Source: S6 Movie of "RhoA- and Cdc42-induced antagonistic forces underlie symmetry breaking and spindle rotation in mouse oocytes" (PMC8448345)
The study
The authors film mouse oocytes going through the second meiotic division, which is highly asymmetric and produces a large egg and a small second polar body. Oocytes arrested in metaphase II, with the spindle lying near and parallel to the cortex, are activated without sperm by a brief ethanol treatment. The authors ask how the spindle changes its orientation during this division.

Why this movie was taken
It is part of the basic description of division in oocytes given no inhibitor. Two activated oocytes are shown side by side, one per panel, each with a printed label. Both were injected with cRNA for H2B-mCherry, which marks DNA (shown in yellow); the spindle itself is not labelled. Each frame is a maximum projection of 20 confocal planes 3.2 µm apart, taken with a 20x objective at 37°C, every 2 min; the printed clock runs from 0 to 106 min. Scale bar 10 µm.

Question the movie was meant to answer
How do the positions and orientation of the DNA change over time in each oocyte, and how does the timing compare between the two?

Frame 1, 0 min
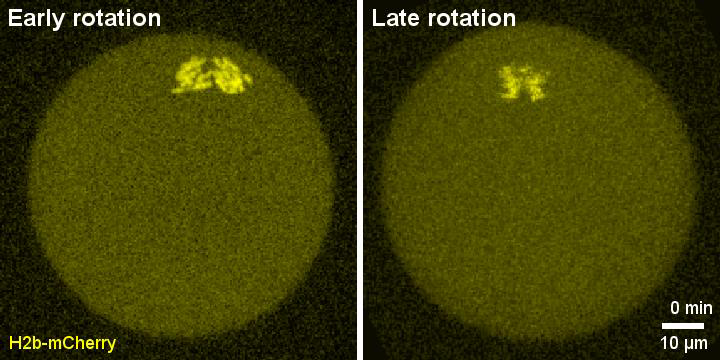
Each cell is a mouse egg about 75 µm across, and it must divide very unequally. The meiosis II spindle pulls sister chromatids into two sets, one to be expelled in a small second polar body and the other kept in the egg. At metaphase II arrest the barrel-shaped spindle lies parallel to the cortex, beneath an actin-rich cap induced by chromatin through Ran-GTP. Ethanol raises calcium, as sperm would, so APC/C destroys cyclin B and securin and separase cuts the remaining cohesin. A parallel spindle holds both chromatid sets near the cortex, so one must come to lie outward and the other inward. The movie tests when this symmetry breaks, using H2B-mCherry on the DNA to infer the axis of the unlabelled spindle.

Both oocytes appear to be in early anaphase II already, as each has two chromatin masses side by side near the cortex instead of one metaphase plate. The masses lie roughly 9 µm apart in the "early" oocyte, still touching on their inner side, and about 6 µm apart in the "late" one. The early oocyte is not perfectly balanced: its axis is tilted about 14° to the local surface, leaving one set about 2 µm farther from the egg centre. In the late oocyte the sets differ by only about 1 µm. Such a tilt could bias which set goes outward, although the projection hides tilt in depth. The diffuse cytoplasmic signal is probably histone not bound to chromatin.

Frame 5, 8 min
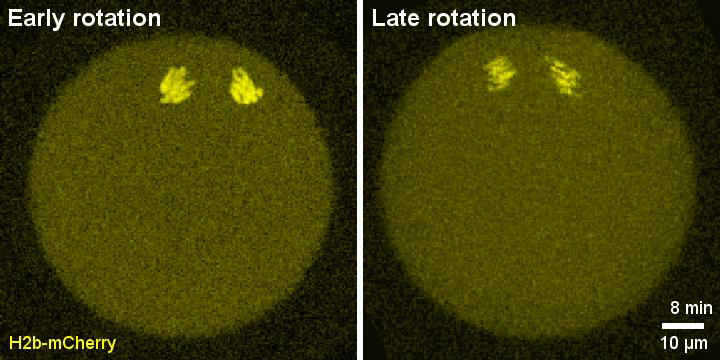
Both oocytes are carrying out the main segregation step of anaphase II, as spindle microtubules pull sister chromatids apart roughly along the cortex. The sets go from about 9 to 16–17 µm apart in the early oocyte and from about 6 to 15–16 µm in the late one, a mean separation near 1 µm/min. Separation is already slowing in the early oocyte but stays fairly steady in the late one, so the first may be slightly further into anaphase. Pole-directed chromatid movement and spindle elongation could both contribute; without labelled microtubules they cannot be separated. Chromatid arms still trail toward the midzone, so compaction has barely begun.

Neither axis has clearly turned away from the cortex. The early oocyte keeps its tilt of about 14° to the surface while the difference in distance from the egg centre grows from about 2 to 4 µm, which is what lengthening a tilted spindle would give. The late oocyte's axis lies closer to parallel, with one set about 2 µm farther out. The two DNA pairs also move differently: the early pair shifts 2–3 µm inward, while the late pair moves 2–3 µm toward the cortex within the first 4 min and stays there. Cortical attraction could explain the outward shift and an early push from the midzone cortex the inward one, but no furrow is resolved in either cell.

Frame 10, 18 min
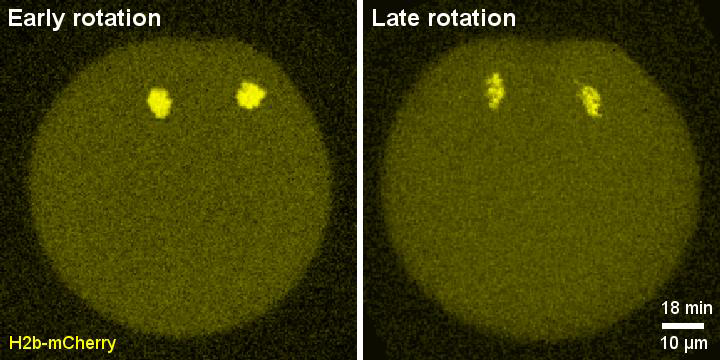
Both oocytes are in late anaphase, and the cortex over the midzone begins to move inward. The chromatid sets reach about 22 µm apart in the early oocyte and 23 µm in the late one, at roughly 0.5 and 0.75 µm/min. Spindle elongation may contribute but is not required by this spacing: in another oocyte of the same study with labelled microtubules, the spindle is already about 32 µm long when the sets are only 10 µm apart. Movement of chromatids toward the poles could therefore cover much of the distance.

The surface between the sets flattens by about 1 µm in the early oocyte but sinks 4–5 µm in the late one, leaving a shallow dip between two shoulders. As that dip forms, both of the late oocyte's sets move about 3 µm toward the egg centre together. This fits ingression pressing on the central spindle, although no force is imaged.

The early oocyte's existing asymmetry now widens: one set moves about 3 µm deeper while its sister stays near the cortex, and the axis turns by about 5–6°. The late oocyte's axis changes by only a few degrees, and its sets remain at similar depths. Chromatin compacts in both, by about a third in the early oocyte and a quarter in the late one.

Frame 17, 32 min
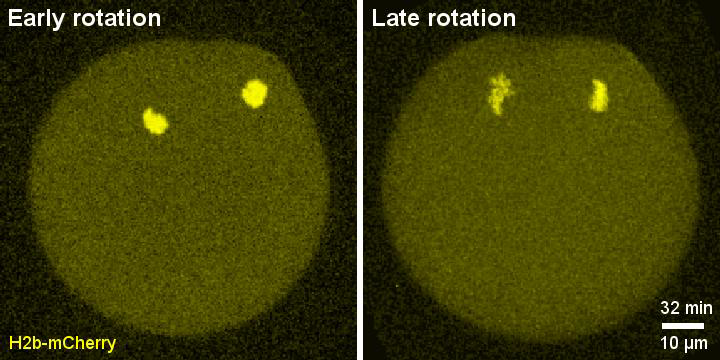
The early oocyte is now clearly rotating its division axis, while the late one makes only a small turn that evens up its two sets. In the early oocyte the axis barely turns until about 22 min, then speeds up, going from about 5° to 16°. One chromatid set sinks roughly 4–5 µm while its sister stays close to the surface, making it the likely polar-body set. By 30–32 min the cortex over that outer set stands about 2 µm beyond the egg's round outline and its far flank is flattened, the first outline of a bulge.

Elongation has slowed sharply in both, to about 25 µm in the early oocyte and a near-plateau at 24 µm in the late one. The late oocyte's tilt first deepens to about 8° at 22 min. Then the deeper set rises about 2 µm while its sister stays in place, so the axis comes back to near level by 32 min and that set now lies slightly farther from the egg centre. The cortex above it moves outward by about 1 µm over the same minutes. The midzone dip is deepest, near 5 µm, at 20–26 min and then becomes only about 1 µm shallower, so midzone ingression alone does not ensure full rotation. Probably opposing forces are nearly balanced there: ingression pushing the spindle inward, and cortical attraction holding both chromatid sets. In the early oocyte one set has probably lost that hold.

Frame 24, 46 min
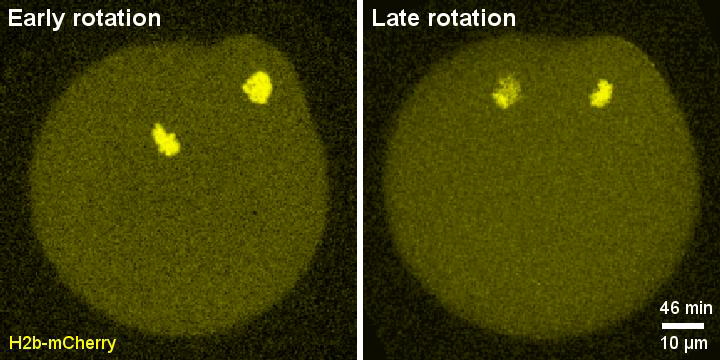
The early oocyte is turning its division axis as a nearly rigid unit and enlarging a bulge around one chromatid set, while the late one stalls close to parallel. In the early oocyte the axis goes steadily from about 16° to 30°, near 1°/min, while the sets stay about 25 µm apart, so rotation now continues with almost no elongation. One set sinks about 4 µm and moves sideways beneath its sister, which moves outward by 1–2 µm.

The cortex over the outer set rises from about 2 to 4 µm beyond the round outline, and by 44–46 min it has a notch on its inner side and a flattened far flank. This strengthens its identification as the polar-body set. The bulge grows alongside rotation, so neither is shown to cause the other; probably chromatin-induced cortical actin and the contractile ring shape it together.

The late oocyte's small turn ends by 36–38 min and its axis then holds still, with the sets 23–24 µm apart. The set that rose now lies nearly 3 µm farther from the egg centre than its sister. The cortex over it swells by 1–2 µm while the cortex over its sister recedes by about 1 µm, so the cell is already slightly polarized although neither set has visibly lost its hold. Both sets become shorter and rounder at nearly unchanged area, which could be a change in their orientation rather than further compaction.

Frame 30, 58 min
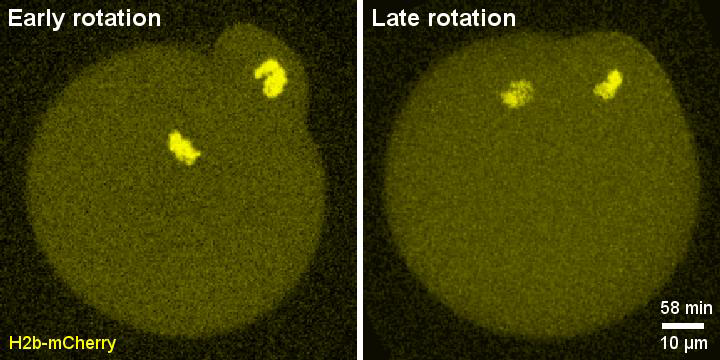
The early oocyte is now shaping its polar body while rotation slows, and the late oocyte resumes turning after a stall of about 12 min. In the early oocyte the axis goes from about 30° to 38°, slower than before, as the inner set slides sideways beneath its sister and sinks 1–2 µm. The outer set moves outward with the growing bulge, and the sets draw another 1–2 µm apart. Notches now flank both sides of the bulge, probably a contractile ring closing around the axis. The inner plate still lies nearly across that axis, suggesting an intact spindle. The outer chromatin opens into a curved C, perhaps a ring-like set turning into view or early loosening.

In the late oocyte the axis begins tilting again at about 50 min and reaches 6–8°, nearly 30 min after the early oocyte sped up. The set that had already risen moves a further 2–3 µm outward with the cortex over it, while its sister stays at nearly the same depth. The side was thus set by the earlier small turn, which came together with the first swelling of the cortex. The balance seems here to be broken by outward movement of one set more than by inward sinking of the other.

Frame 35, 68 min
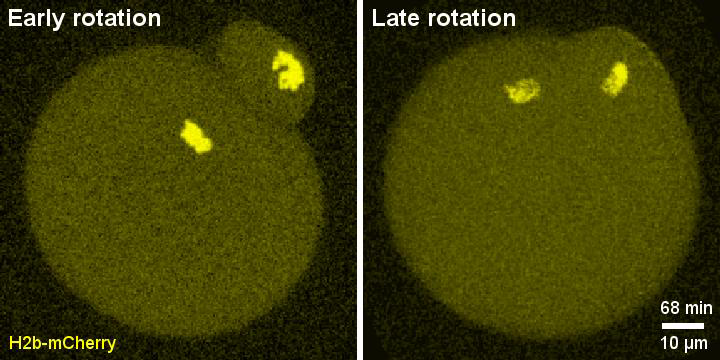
The early oocyte has largely finished rotating and is now moving its division axis into the forming polar body. Its axis stays near 36–39° and its sets 27–28 µm apart, but both travel about 4 µm outward together, so the inner set reverses its earlier sinking. This shared motion fits a still-connected central spindle being drawn or pushed outward, perhaps by bulge growth and cortical flow. The notch on the bulge's far flank sharpens, and the outline of the neck narrows from about 29 to 26 µm. By 68 min the cytoplasmic signal also dims along a line crossing the whole neck, with the DNA axis passing near its middle. A furrow is probably closing around the midzone from all sides, as a contractile ring would. The outer chromatin keeps its broad, bright C shape, favouring a ring-like set over loosening.

The late oocyte turns only slightly, to about 8°, at constant separation. Its outer set moves 1–2 µm outward as the overlying cortex bulges further, while its sister does not sink. Symmetry is therefore broken, but this rotation progresses much more slowly than the early oocyte's 1°/min phase.

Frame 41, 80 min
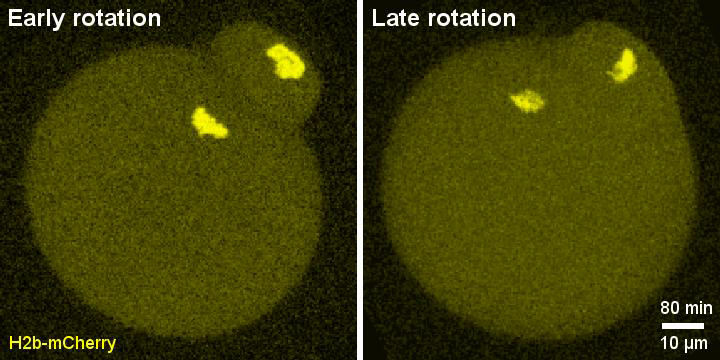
The late oocyte now rotates at full speed, while the early one moves from rotation into polar-body cytokinesis. In the late oocyte the axis turns slowly until about 74 min, then faster, going from about 8° to 20° and matching or exceeding the early oocyte's 1°/min. It passes 16° some 45 min after the early oocyte did. Its outer set moves about 3 µm outward with the growing bulge, and its sister now sinks about 2 µm. Outward movement thus preceded sinking here; probably the inner set lost its cortical hold once the other side dominated.

In the early oocyte the axis changes by only a few degrees, but the sets approach steadily, from about 27 to 23–24 µm. Most of this comes from the inner set moving toward the neck, while the outer set slides sideways within the bulge. Probably the central spindle is being compacted by the closing ring, although tilt in depth could contribute. The cleft beside the bulge looks more defined, but separation is not resolved. The outer C closes up, again arguing against loosening.

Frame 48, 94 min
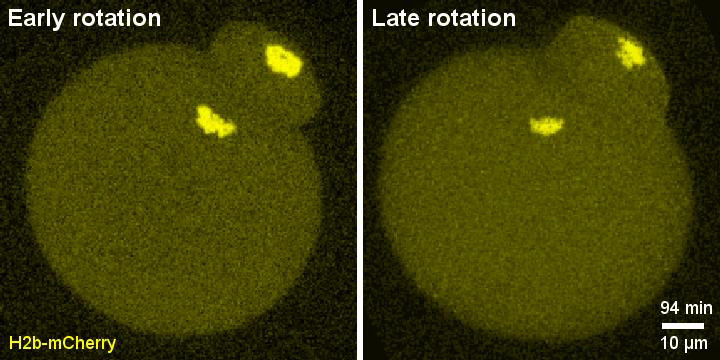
The late oocyte completes most of its rotation in this interval, while the early one holds its rotated geometry. In the late oocyte the axis turns steadily from about 20° to 41°, near 1.5°/min, close to the early oocyte's final angle. It passes 30° roughly 40 min after the early oocyte did, so the delay lies mainly in starting rotation, not in the turn itself. The inner set now moves most, sinking about 6 µm and sliding 4–5 µm beneath its sister, while the outer set travels about 3 µm outward with the bulge. This supports release of the inner set once the other side dominated. Separation grows only about 2 µm, so elongation is not the main cause. A second notch appears on the bulge's far flank near 90 min, probably ring ingression, well after rotation began.

In the early oocyte the sets approach by another 1–2 µm and the outer C fills in, but the neck does not clearly narrow, so abscission remains unproven.

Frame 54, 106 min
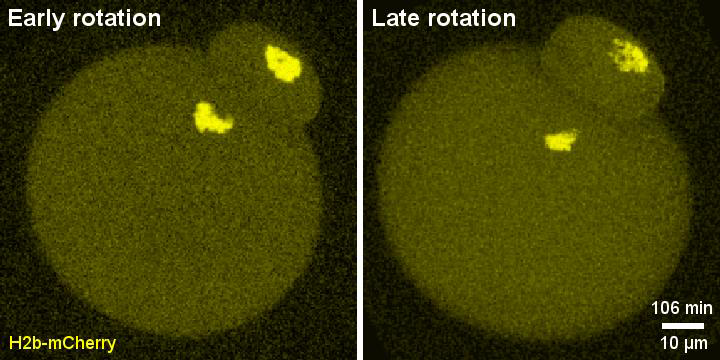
The late oocyte finishes most of its rotation as polar-body cytokinesis advances, while the early one holds its geometry. In the late oocyte the axis turns from about 41° to a peak of 57° at 102 min, mostly at 96–102 min, then swings back to about 49° by 106 min. The turn comes almost entirely from the inner set, which sinks about 4 µm and slides about 4 µm beneath its sister, while separation stays near 26–27 µm. The partial return comes from both sets shifting by 1–2 µm, so the axis may be settling within the neck. Notches deepen on both flanks over the same minutes, the bulge rounds into a distinct lobe, and by 102 min the signal dims along a line across the whole neck. Furrow ingression may help centre the spindle through the neck; abscission is not shown. The outer chromatin spreads into a porous patch, perhaps a ring-like set turning into view, as suggested in the early oocyte, or real loosening.

In the early oocyte the sets stay about 21–22 µm apart, and the inner plate bends and thickens.

Both oocytes thus reach a steeply tilted division with one set in the polar body, about 40 min apart, mainly because the late one stayed close to parallel longer.

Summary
A meiosis II oocyte must place one chromatid set in a small polar body although its spindle starts nearly parallel to the cortex. In both activated oocytes, H2B-mCherry shows the sets separating along the cortex from 0 to 18 min, to 22–23 µm, as the midzone cortex flattens or dips.

The early oocyte starts with a tilt of about 14° to its surface and widens that asymmetry. After about 22 min one set sinks while its sister stays near the surface. The axis reaches 30° by 46 min and 38° by 58 min, and the cortex bulges around the outer set from about 30 min. The late oocyte starts closer to balance. At 24–36 min its deeper set rises and becomes the slightly outer one, the axis then stalls near parallel until about 50 min, tilts slowly, and turns quickly from 74 to 102 min, peaking at 57°.

Furrow notches flank each bulge and a cleft crosses each neck, but abscission is not shown. Known Ran-GTP signalling from chromatin activates cortical Cdc42 and builds the actin cap (PMC3690527), and probably supplies attraction opposed by midzone ingression. Earlier work also linked rotation to cap protrusion plus a one-sided furrow and found it blocked without myosin II activity (PMC3179692). In companion movies of this study, inhibiting PLK1 or ROCK can leave both sets near the cortex. This movie images neither force, so the mechanism remains inferred.

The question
In both oocytes the sets separate roughly parallel to the cortex (0, 18 min), then one moves inward and its sister occupies the bulge (58, 80, 106 min). The final angles, about 38° and 50°, are measured in the image plane; because the bulges form off to one side, both axes end near perpendicular to the local surface.

Sustained rotation starts near 22 and 50 min, after a small earlier turn in the late oocyte, and the axes pass 30° near 46 and 87 min. Separation is similarly timed, so the delay lies between anaphase and fast rotation. At 58 min the contrast is clearest. The movie answers position and relative timing clearly, but true angles only partly, because projection hides depth. Two cells cannot show typical timing or cause.

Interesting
1. The early oocyte's polar-body set is already about 2 µm farther out at 0 min, whereas the late oocyte's polar-body set starts as the slightly deeper one and swaps near 30 min. The starting tilt may set both the side and the delay. Confidence is low with two projected cells. Measure tilt in 3D at anaphase onset in many oocytes against rotation onset, and nudge spindles to change it.

2. The late oocyte's midzone dip reaches about 5 µm at 20–26 min, then shallows only slightly and persists at 3–4 µm for half an hour with little rotation. Ingression may be insufficient until one set loses cortical hold. Moderately sure of the dip, unsure of the cause. Image myosin II, RhoA activity and microtubules together, and locally activate or inhibit RhoA.

3. The outer chromatin becomes curved or porous after rotation, its projected area growing from about 30–35 to 55–57 µm² in both oocytes. The inner set stays compact in the late oocyte but also enlarges in the early one. The polar-body environment might alter chromatin packing, but viewing angle could explain it. Low confidence; test with high-resolution 3D imaging of chromatin volume, and nuclear-envelope markers. Timing of envelope assembly would show whether the sisters differ.

